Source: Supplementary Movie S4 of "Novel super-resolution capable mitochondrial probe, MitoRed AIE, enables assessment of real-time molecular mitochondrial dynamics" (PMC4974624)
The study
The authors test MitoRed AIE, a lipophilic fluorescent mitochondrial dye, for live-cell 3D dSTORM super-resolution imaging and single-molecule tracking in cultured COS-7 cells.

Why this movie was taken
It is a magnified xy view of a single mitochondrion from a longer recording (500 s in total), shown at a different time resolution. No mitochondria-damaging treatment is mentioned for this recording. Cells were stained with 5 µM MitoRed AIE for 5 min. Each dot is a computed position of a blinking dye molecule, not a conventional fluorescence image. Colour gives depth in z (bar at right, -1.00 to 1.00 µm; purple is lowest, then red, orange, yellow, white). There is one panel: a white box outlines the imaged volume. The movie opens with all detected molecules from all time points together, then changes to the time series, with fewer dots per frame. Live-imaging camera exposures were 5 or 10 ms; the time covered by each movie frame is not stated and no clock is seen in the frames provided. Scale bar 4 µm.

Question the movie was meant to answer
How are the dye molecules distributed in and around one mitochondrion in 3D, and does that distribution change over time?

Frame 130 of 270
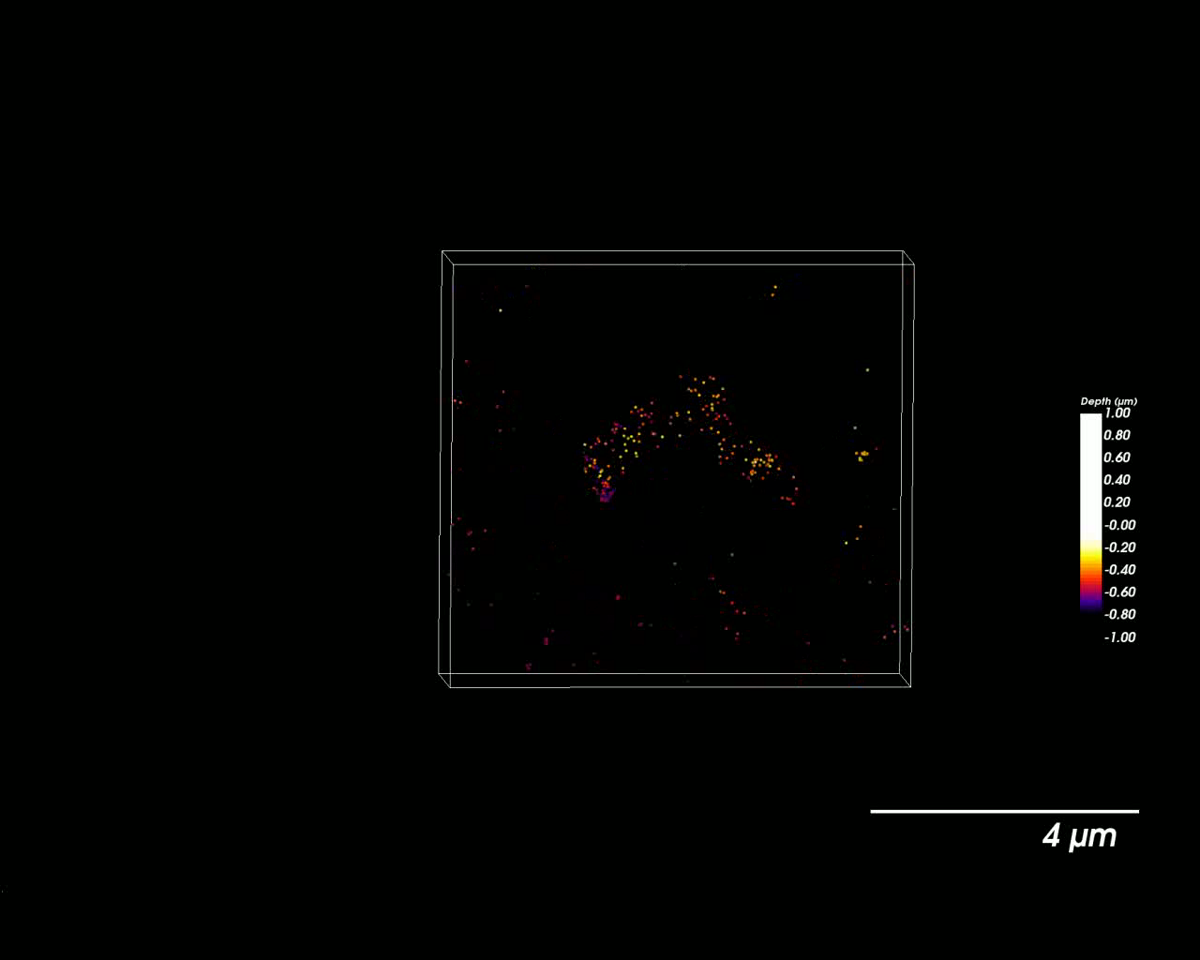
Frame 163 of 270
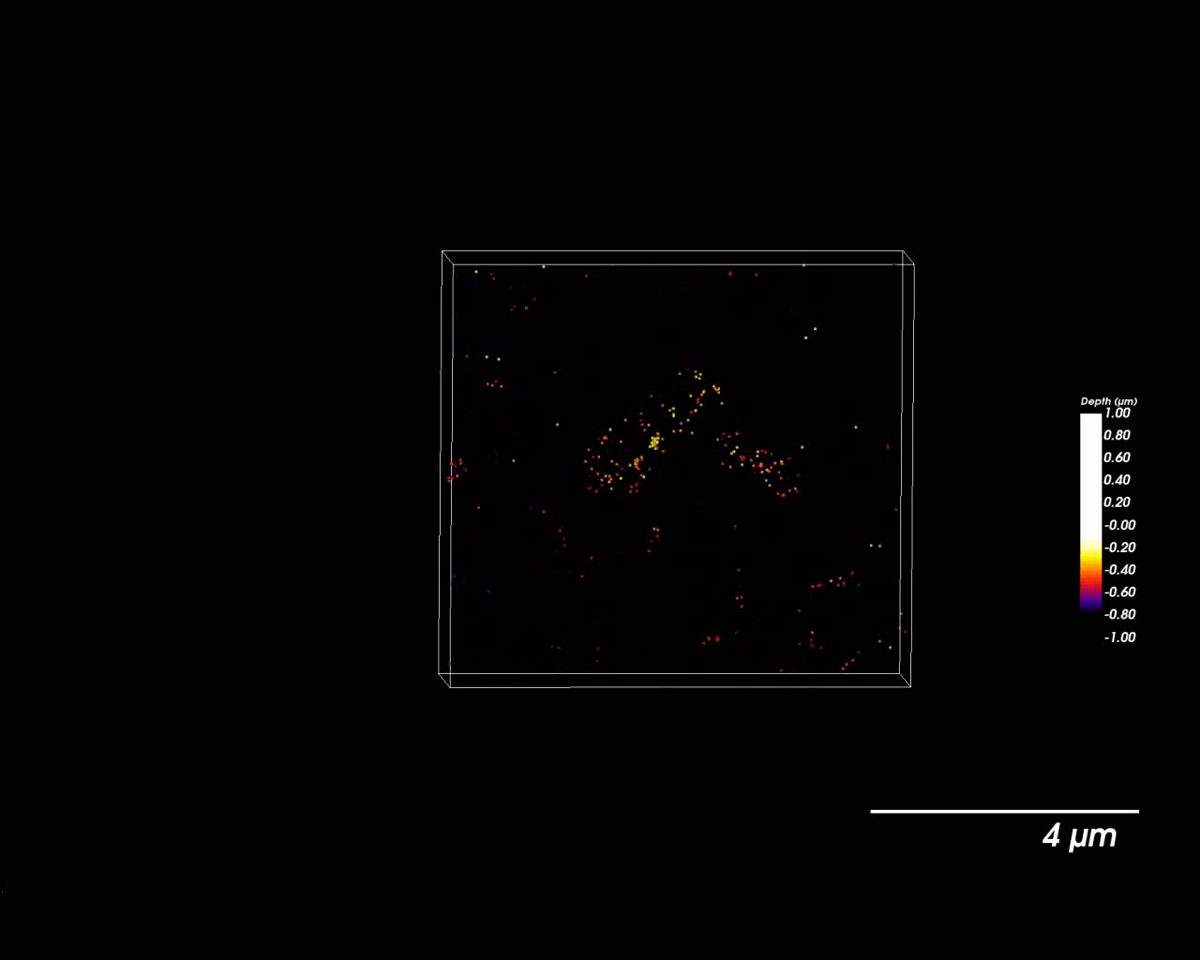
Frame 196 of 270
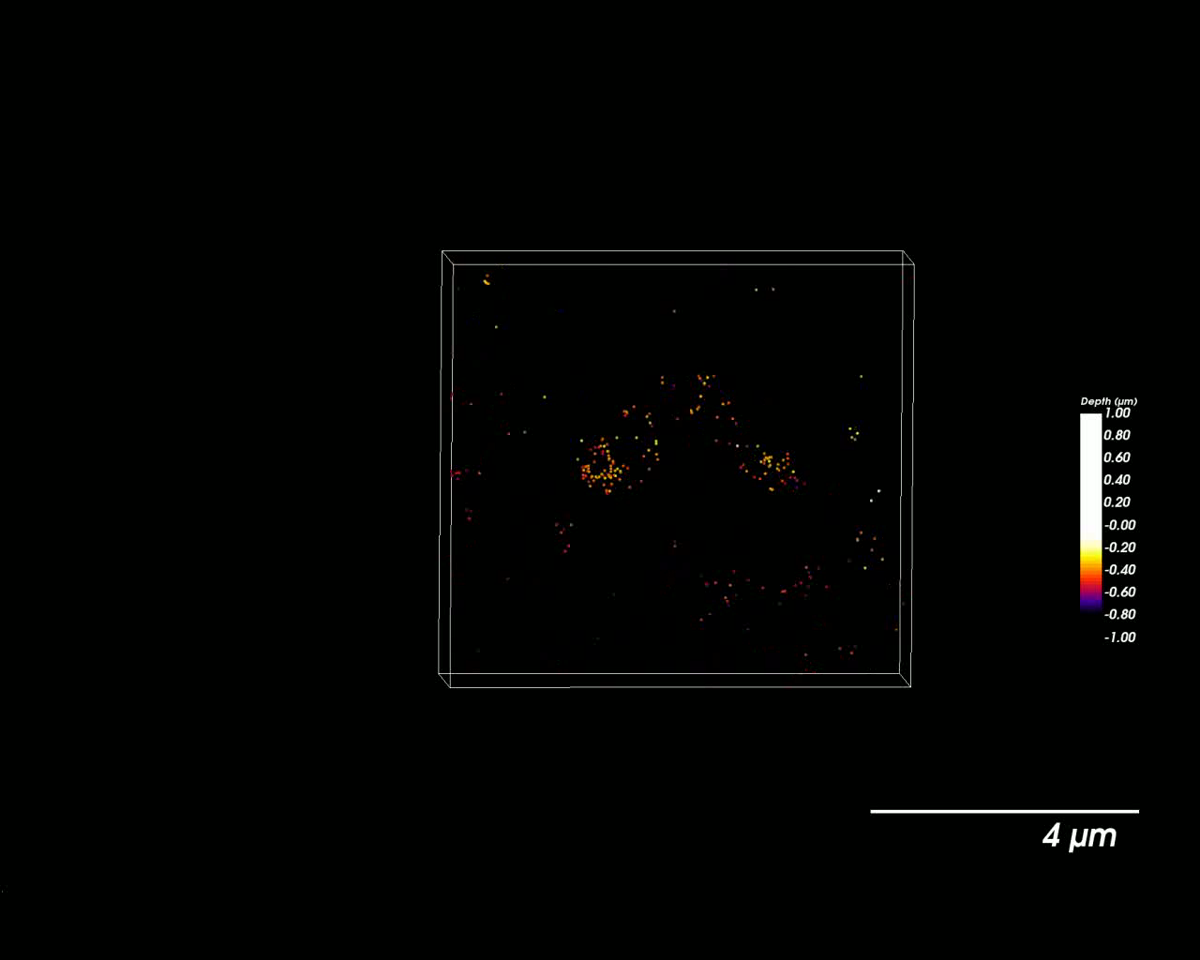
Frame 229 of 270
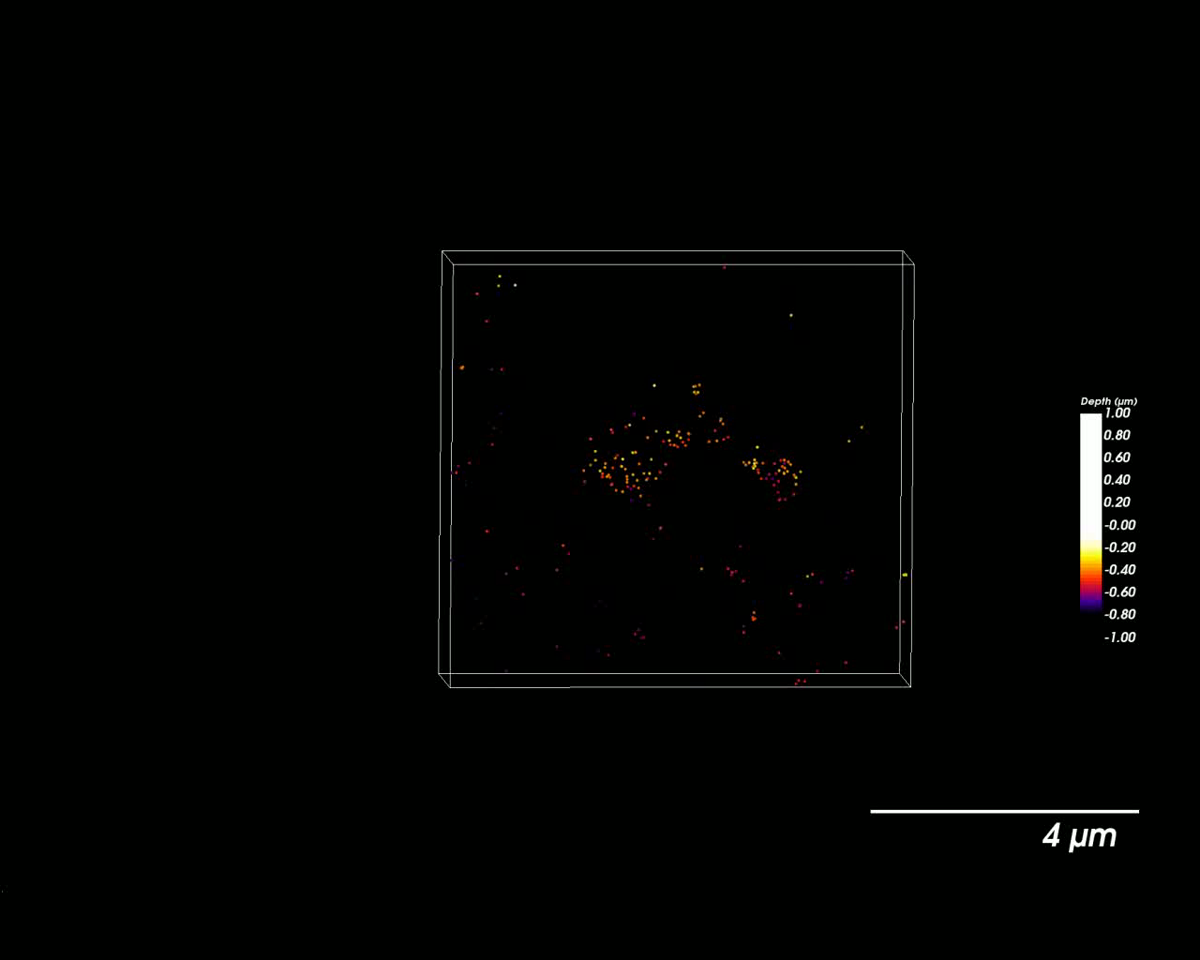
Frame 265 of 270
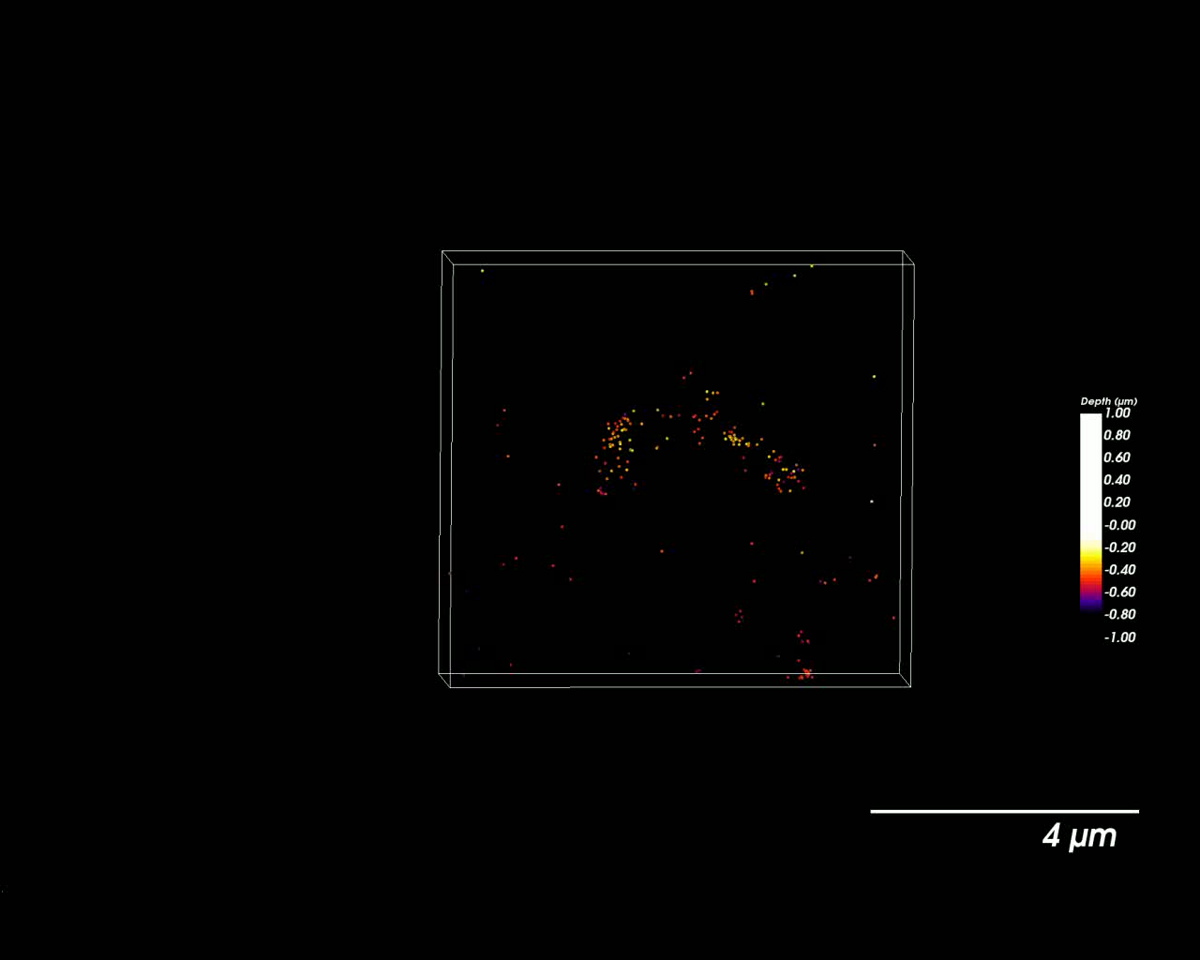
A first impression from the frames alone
The elbow may be a short third branch (stub) that becomes dye-poor at its base late in the movie. Seen: in the pooled map the elbow projects outward past the point where the lobe joins the arm, so the organelle looks more like a short-stubbed Y than a simple bend. In several later snapshots (229, 242, 249 and most clearly 257) a few molecules or a dense tip cluster lie apart from the arch linking lobe and arm, with a sparse stretch of roughly 0.3-0.5 µm between. Earlier notes measured about 0.35 µm of outward tip advance, followed by loss of about half the elbow's detections. Inference: the tip could be a branch pulled out by a motor or by endoplasmic reticulum contact, then narrowing at its base or beginning to bud off. The notes tested for fission mainly on the arm side, not at the base of this stub. Sparse sampling is the main alternative.

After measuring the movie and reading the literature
Mitochondrial stub thins at base, never separates
In the one mitochondrion recorded, the bend pushes out a short stub whose base later holds moderately less dye, but the stub stays joined to the body and the notch beside it fills in, so nothing is seen to pinch off.

This is one mitochondrion in one recording, and the two tests that would settle the mechanism (division and membrane markers, electron microscopy) cannot be run. Two tests that could be run limit the claim. Following the stub as it moves, the late dip at its base is moderate: valley/peak 0.55, the lowest of 8 windows, but with bootstrap ranges that overlap the early ones. A largest-void test does not show that a cavity has opened.

Within those limits the first reader was partly right. A short stub does emerge at the elbow. Its tip advances about 0.2 um, not 0.35, and later retreats slightly. The parent Movie S2, the same recording with wider time windows, shows the same stub. In fixed boxes with near-equal totals, detections at the base fall from 159 to 43 while the tip remains populated. Random thinning of frames 60-130 reaches so deep a valley in only 0.05% of draws. Part of the fall is therefore real thinning and part is movement of the bend across the boxes. The single-frame gaps are weak evidence: 22% of late frames show one, and lower counts alone predict 7.5-9%.

The budding reading fares badly. The smallest jump joining tip to arch is 0.056 um in the late pool against 0.047 um at first. In short, 6-frame pools, 6 of 6 late pools (0.15-0.21 um) lie within the range of the 11 early ones (0.15-0.25 um). The base is still about 0.35 um wide. Meanwhile the notch between stub and lobe gains dye: 1 to 53 detections in a fixed box, and 11 to 48 from its low point in the moving frame.

I read this as an elbow that changes shape without dividing: a blunt stub comes out, then merges into a broader bend. That it swells, loses cristae, or is harmed by light is not tested. A dark spot inside the elbow in S2 hints at it, and a deliberately light-damaged cell in S6 forms a hollow ring, but in the moving frame the region beside the stub base does not empty. Simple movement or tilt is the main rival.

The paper does not describe it; Fig. 2E pools all times. Local expansion without fission (PMC5762872), protrusion before swelling (PMC10691360), and tubules that are cut or retract (PMC10998583) are known. What remains is a small example of a known kind.

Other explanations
(1) Pure rigid motion or tilt of the bend, with no real base thinning. For: moving-frame valley drops only to 0.55 with overlapping ranges. Against: fixed-axis valley survives thinning and block tests, notch regains detections in both frames of reference, and median depth of tip, base and arch is unchanged. About 0.22.
(2) Base narrowing towards fission or budding. For: base width 0.5 to 0.35 um, fewer detections. Against: no increased break in 6 of 6 late pools, second path to the lobe. Recording ends, and there is no Drp1, ER or outer-membrane marker. About 0.08.
(3) Sparse sampling alone. For: elbow dots fall from 31 to 18 per frame; thinning explains a large part of snapshot gaps. Against: pooled equal-count test. About 0.07.
(4) Repeated blinking at the tip, frames 257-258. Against: valley unchanged without 256-260. About 0.02.
(5) Stub fusing with lobe to close a loop around a hole. For: S2 dark spot with rim. Against: void test undecided, side of base not emptied. About 0.01-0.05.

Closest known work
Nearest: PMC5762872 (opened). After CCCP, part of a mitochondrial tube, at an end or the middle, expands to a ring-like form without fission or fusion; by EM these are usually indents, not through holes. Same: local broadening without division. Differs: uncoupler, minutes, mouse fibroblasts/HeLa, no preceding stub; and here an empty centre is not proven. Left as new: only the order of stub first, then refilled notch, in one untreated COS-7 mitochondrion.
PMC10691360 (opened): photosensitised HeLa mitochondria send out tubules, then swell. Same order; differs in added photosensitiser and long tubules.
PMC10998583 (opened): COS-7 tubules are pulled out, then cut at the junction or retract. Retraction is already described, so the return of a stub is not new in itself; here it is blunt and uncut.
PMC13335114 (opened): AIE dyes generate ROS and high light causes swelling; different dyes.
PMC7478960 (abstract only): KIF5B-driven tubulation at ER contacts; neither is labelled here.

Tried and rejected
Early crops and first dot detector were mis-set, replaced in a check. Snapshot gaps as proof of a break: largely predicted by thinning. Tip burst as cause: removed, no effect. Proven cavity: not supported by the void test or by counts beside the base. Threefold base loss as stated by fixed boxes: weakened by following the stub. Depth: no change in medians, colour-to-depth is coarse. Side view S5: too sparse. Bleaching: organelle counts fall only from 2,320 per 29 frames to 2,091 per 36. Cannot be run: fission, ER, motor and cristae tests need markers or raw localisations that are not in the movies.

